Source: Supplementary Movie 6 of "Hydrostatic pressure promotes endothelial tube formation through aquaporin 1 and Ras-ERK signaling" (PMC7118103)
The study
The authors expose cultured human umbilical vein endothelial cells (HUVECs) to a hydrostatic pressure of +50 mmHg, chosen to match the average rise in blood pressure during exercise, and test how the cells sense and respond to it.

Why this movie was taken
It is one of a set of live recordings of cell shape with and without pressure, and with and without a drug. Here the cells were treated with mercuric chloride (HgCl2), used to block water flux through the water channel aquaporin 1, and then put under pressure in a custom-made pressure chamber on the microscope. Companion movies show HgCl2 without pressure, and the solvent (ethanol) alone with and without pressure. Cells were grown to high confluence on gelatin-coated glass and kept in serum-free medium. Single panel, phase contrast, no fluorescent marker. The printed clock runs from -60 to 600 sec, one frame every 15 s; filming starts 1 min before pressure is applied. Scale bar 50 µm.

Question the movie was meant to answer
When water flux is blocked with HgCl2, does the shape or area of the cells change after pressure is applied, and if so, how and when?

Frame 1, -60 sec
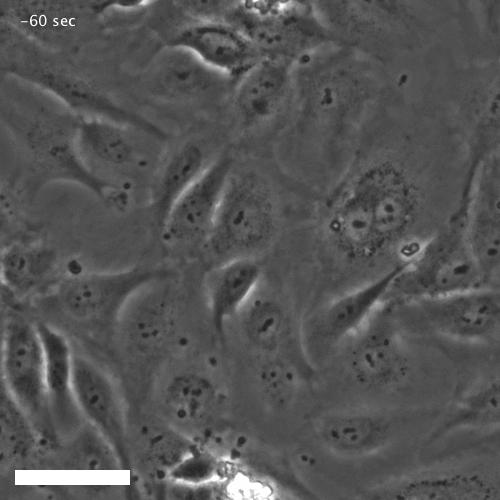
These HUVECs form a nearly confluent endothelial sheet, the cell type that lines vessels and feels blood pressure directly. Each cell's shape reflects a balance between actomyosin pulling inward, adhesions to the gelatin and neighbours holding it spread, and water held inside by osmotic and hydrostatic forces. Aquaporin 1 lets water cross the plasma membrane quickly, so a pressure step could in principle drive water out and change cell volume or shape. HgCl2 blocks this channel by binding a cysteine near its pore, but it also attacks thiols on many other proteins, so the drug is not a clean test.

Pressure is still one minute away, so this is the drug-treated baseline. Most cells are well spread and so thin that their margins barely show in phase, while their nuclei, with dense nucleoli, stand out. One large cell has two nuclei ringed by granules, probably vesicles and mitochondria. Scattered among them are narrow, spindle-shaped cells whose bright halos indicate thicker bodies and steeper edges. A few highly refractile clumps are probably rounded or dying cells. The sheet as a whole remains attached, with no general rounding, so HgCl2 has not grossly collapsed it; the halos and margins are what to watch once pressure rises.

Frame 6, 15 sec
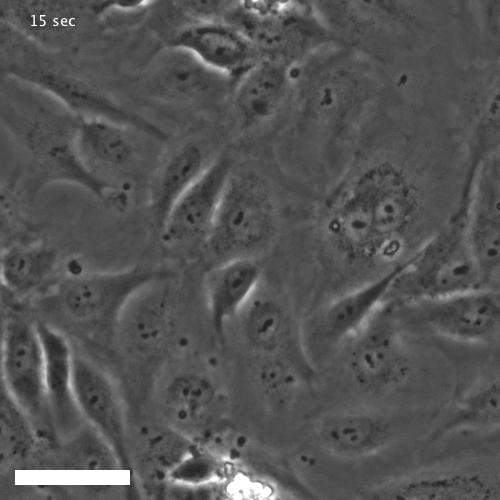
The endothelial sheet is almost motionless before pressure and stays so through its first 15 s. In the baseline minute cell features shift by a median of only about 0.07 µm, whereas in the companion movies without HgCl2 they shift about 0.3 µm in the same minute. The drug-treated cells are therefore already unusually still, so stillness after the step cannot simply be read as a blocked pressure response. The spindle cells keep their outlines and edge halos, the binucleate cell keeps its ring of granules, and no gaps open.

An immediate squeeze was not expected: 50 mmHg compresses water by only a few parts per million, and pressure acting equally on all sides passes almost instantly into the cytoplasm. A shape change would need water to cross the membrane or actomyosin to pull harder, which usually takes tens of seconds to minutes.

Only loose material moves clearly. Between 0 and 15 s three separate objects jump to the same side: the refractile body at the spindle cell's tip by 8–10 µm, a round dark particle by about 14 µm and a smaller one by about 20 µm, against 1–6 µm per frame before. Pressure onset therefore probably stirred the medium, and the cells may have felt a brief shear as well as pressure. The tip the body uncovers has not retracted.

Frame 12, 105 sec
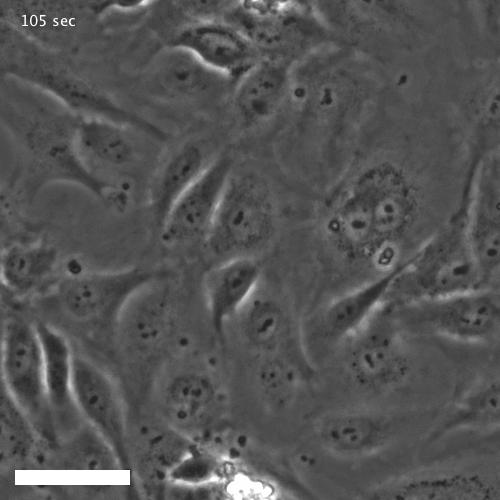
The HUVEC sheet still shows no shape response after 105 s of pressure. The spindle cells' tips stay anchored, their edge halos keep their width and brightness, and the binucleate cell's granules stay in place around its nuclei. The actomyosin pull and adhesions are therefore probably still in balance, with no sign of contraction or detachment.

This window is more informative, because water-driven or contractile changes could have begun by now. The stillness fits a block of water flux, but the cells were just as still before pressure rose, so it fits a general mercury effect equally well. A small water loss also remains possible: 50 mmHg balances about 3 mOsm, so at most roughly 1% of cell water could leave, and only if a pressure difference lasted across the membrane.

The refractile body moves about 5 µm toward the spindle cell's narrow process within 30 s of its jump and then hovers, while the round dark particle drifts about 9 µm over a cell that does not deform. These steps are ordinary drift, much smaller than the common jump at pressure onset.

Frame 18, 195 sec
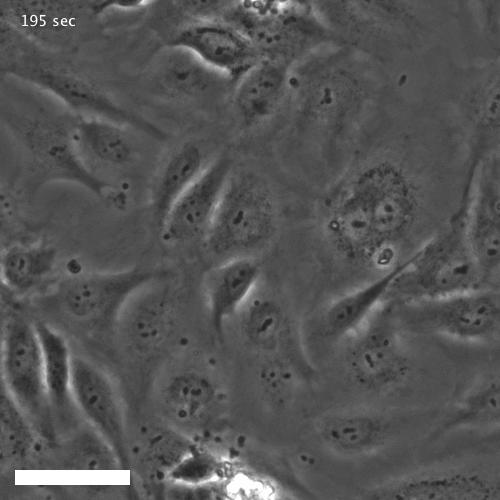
The HUVEC sheet still holds its shape after more than three minutes of pressure. The spindle cells keep their tips, widths and halo outlines, neighbours open no gaps, and the binucleate cell keeps its outline and ring of granules. Its nuclei look slightly fainter, but cells, halos and loose particles all lost contrast together in one step between 105 and 120 s, so this is a focus shift and not swelling or thinning.

In other endothelial cells, strong Rho-driven contraction is quick: thrombin lowers barrier resistance and builds peripheral actin bundles within 3 minutes (PMC10717653). Nothing that would show as such a contraction has begun here. Water also leaks slowly through the lipid bilayer, so blocking aquaporin 1 should delay equilibration rather than prevent it. If the block explains this stillness, fast flux through the channel may matter as a trigger for contraction, but that is a guess, and general mercury toxicity remains possible.

A small dark particle wanders about 5 µm across a flat cell whose nucleolus stays put, so it is probably loose on the surface.

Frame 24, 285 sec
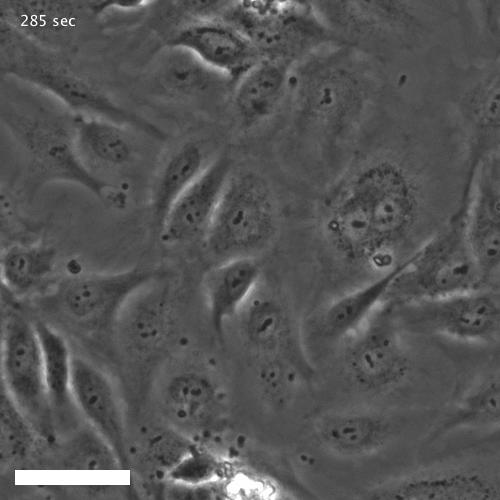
The HUVEC sheet still mounts no visible shape response after nearly five minutes of pressure. The spindle cells keep their tips, widths and edge halos, neighbours remain in contact, and the binucleate cell's nuclei fade no further.

The cells also show no ruffling or advancing edges: since pressure began, their features have shifted by a median of only 0.2 µm. Quiescence of a confluent, serum-starved sheet is a poor explanation, because in the companion movie with solvent alone and no pressure, cells shift about 0.9 µm over the same time, while HgCl2 without pressure holds them as still as here. Mercury, directly or through lost water flux, has therefore probably slowed motility in general. If actin turnover or contractility is damped, the cells could not contract whatever water does, so stillness alone cannot single out aquaporin 1.

The refractile body merely turns beside the binucleate cell, and a few small dark particles shift by several micrometres without deforming the cells beneath, as expected of loose debris.

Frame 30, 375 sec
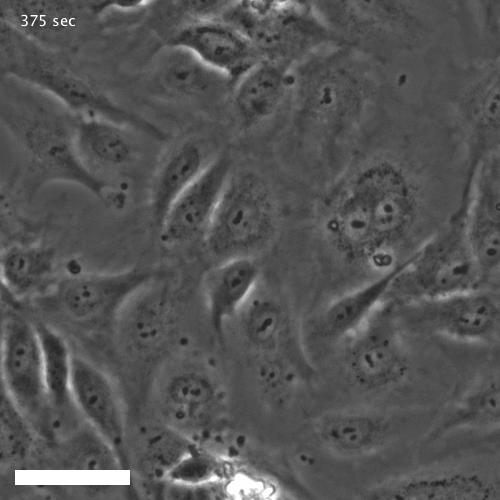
The HUVEC sheet still holds its shape after more than six minutes of pressure. The spindle cells keep their tips, widths and edge halos, the binucleate cell keeps its ring of granules, and no gaps open, so neither sustained contraction nor loss of adhesion has begun.

Slow water leakage through the lipid bilayer has now had several minutes to act, so a merely delayed, large volume change becomes less likely. Pressure passing equally into the cytoplasm leaves little net drive across the membrane, so any lasting water loss should be small. If aquaporin 1 matters, it is probably through a brief or local flux that triggers signalling, though this movie cannot show that.

Among the spindle cells near the scale bar, one dark particle pauses, jumps about 5 µm in one frame and then hovers, and a second beside them drifts about 8 µm, while the nearby nucleoli and margins stay put. Both are probably loose debris, although a large transported vesicle cannot be excluded.

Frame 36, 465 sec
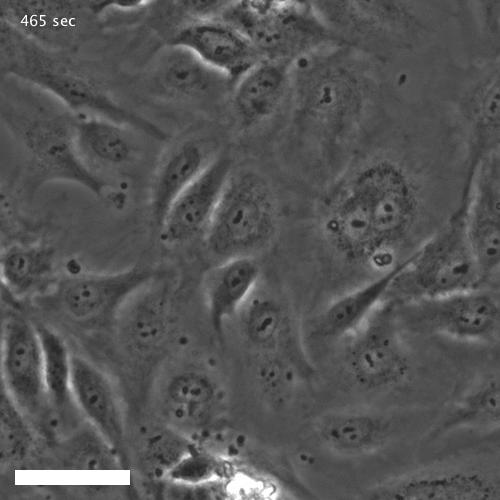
The HUVEC sheet still holds its form after nearly eight minutes of pressure, so neither a fast response nor one delayed by several minutes has appeared. The spindle cells keep their anchored tips, the binucleate cell keeps its outline and granule ring, and neighbours stay in contact. Across 18 cells with trackable texture the mean area stays within about 1% of its value at pressure onset. Actomyosin tension, adhesion and cell volume are therefore probably near their starting balance, although a small change in thickness, or a contraction that raises tension without shortening the cell, could be missed.

One local change begins. On the narrow spindle cell near the scale bar, the halo around the end farther from the bar starts to fade after about 400 s, while the halo at mid-length nearer the bar holds. The edge does not retract, so this end may be flattening, or its neighbour thickening beside it; a single cell does not show a sheet-wide response.

A round dark particle beside the oval cell near the upper clump travels about 9 µm in 90 s, mostly in one direction before turning sideways. That is faster than the rearward actin flow usually seen in spread cells, and the nucleoli and margins beside it do not move, so it is probably loose material drifting over the sheet.

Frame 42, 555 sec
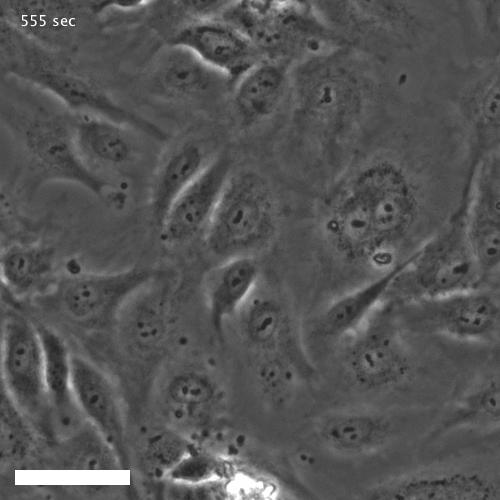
The HUVEC sheet reaches more than nine minutes of pressure with no visible retraction in cells whose margins can be followed; the thinnest edges are hard to see. The spindle cells keep their anchored tips, and the binucleate cell keeps its granule ring. On the narrow spindle cell near the scale bar the far-end halo continues to fade without the edge moving, probably a slow local flattening or a thickening neighbour.

The adherent cells show no new blebs, progressive rounding or nuclear shrinkage, so acute mercury poisoning has not visibly ruptured or detached them. Subtler damage, such as blocked actin turnover or contractile signalling, could still hold them still, and is plausible because HgCl2 without pressure leaves cells equally motionless in the companion movie. Aquaporin 1 block is therefore only one possible reason for the stillness.

The round particle beside the oval cell moves another 9 µm or so, now toward the upper clump, in uneven steps with sideways wobble, while the nucleoli beneath stay fixed. A smaller one between the spindle cells near the scale bar shifts about 5 µm. Both probably lie loose on the sheet.

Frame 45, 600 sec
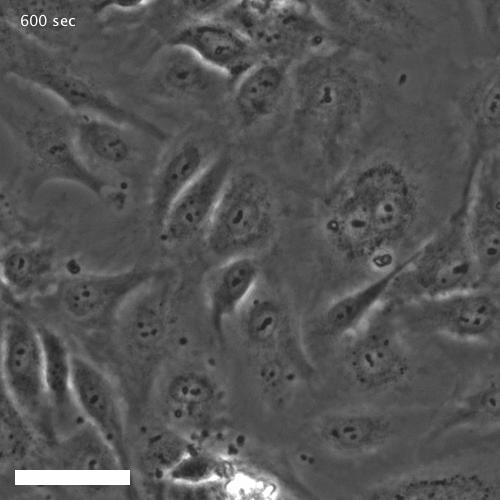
The HUVEC sheet ends ten minutes of pressure in essentially the shape it had before pressure rose, so under HgCl2 neither a fast nor a delayed contraction became visible. The spindle cells keep their tips over these last 45 s, and the binucleate cell keeps its granule ring. Since pressure began, cell features have shifted by a median of 0.3 µm, and mean area in 18 trackable cells has changed by less than 1%. The one local exception is the narrow spindle cell near the scale bar, whose far-end halo is now only about 60% as strong as at the start although its edge has hardly moved.

The result is what one would expect if water flux through aquaporin 1 is needed to trigger contraction, but mercury blocking the contractile machinery would look the same. The second reading gains weight because HgCl2 without pressure stills the cells equally (0.3 µm), while in solvent they shift about 1.7 µm both with and without pressure. Aquaporin 1 knockdown would separate the explanations better.

Only probable loose material moves clearly: the small particle between the spindle cells near the scale bar goes on about 6 µm in the direction it was already taking, toward the neighbouring spindle's edge.

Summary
HUVECs stay spread because adhesions to gelatin and neighbours balance actomyosin tension, while osmotic forces set cell volume. Uniform pressure passes almost instantly into the cytoplasm, so it should barely squeeze a cell. Any shape response probably needs a signal to contract, or water crossing the membrane, partly through aquaporin 1. Here HgCl2 was used to block that channel.

The drug-treated sheet was already almost motionless from -60 to 0 s and stayed so: no squeeze by 15 s, no retraction by 105 or 285 s, no delayed contraction by 465 or 600 s. Cell features shifted by a median of about 0.3 µm over the ten minutes. The spindle cells kept their tips, the binucleate cell kept its granule ring, and no gaps opened. One narrow spindle cell slowly lost part of its halo at one end after about 400 s, without its edge moving. Only loose particles clearly moved, and three jumped together at pressure onset, so the medium was probably stirred.

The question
With HgCl2 present, I saw no general change in cell shape after pressure was applied, early or late. In 18 cells with trackable texture, mean area stayed within about 1% and single cells within about 4%; the thinnest margins remain hard to follow. The movie does not show why the cells stayed still. In the companion movies, HgCl2 without pressure stills cells just as much (0.3 µm), whereas in solvent they shift about 1.7 µm with or without pressure. HgCl2 therefore probably suppresses motility in general, by blocking water flux, by damaging contractile or signalling proteins, or both. With solvent plus pressure some margins do pull back and brighten, but because solvent cells move as much without pressure, one movie of each cannot show how much of this pressure caused. Aquaporin 1 block fits but is not singled out.

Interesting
First, several nuclei stand out more by 600 s than at -60 s. In four of six (oval cell, broad upper cell, the cell beside the middle spindle pair, and one at the left) contrast rose by 16–23%, while fixed particles ended at or slightly below their starting contrast. Focus drift alone is thus less likely, though nuclei and particles may lie at different heights. One nucleus rose similarly with HgCl2 and no pressure, so pressure need not be the cause. Early chromatin or thickness change from mercury is my guess, with low to moderate confidence; focus stacks with a DNA dye would test it.

Second, the binucleate cell and a few other large, flat cells carry dense granules around their nuclei. They may be stressed or senescent. A similar granule-rich cell appears with HgCl2 and no pressure, so pressure is not needed. I am sure of the granules but not their cause; senescence-associated β-galactosidase and lysosome or mitochondrial dyes would help.

Third, three loose objects jumped 8–20 µm to the same side between 0 and 15 s. Applying pressure may therefore also deliver a brief shear, which endothelial cells can sense. I am confident of the jump, less so of its strength as a stimulus; tracking beads in the chamber during a pressure step would measure the flow.

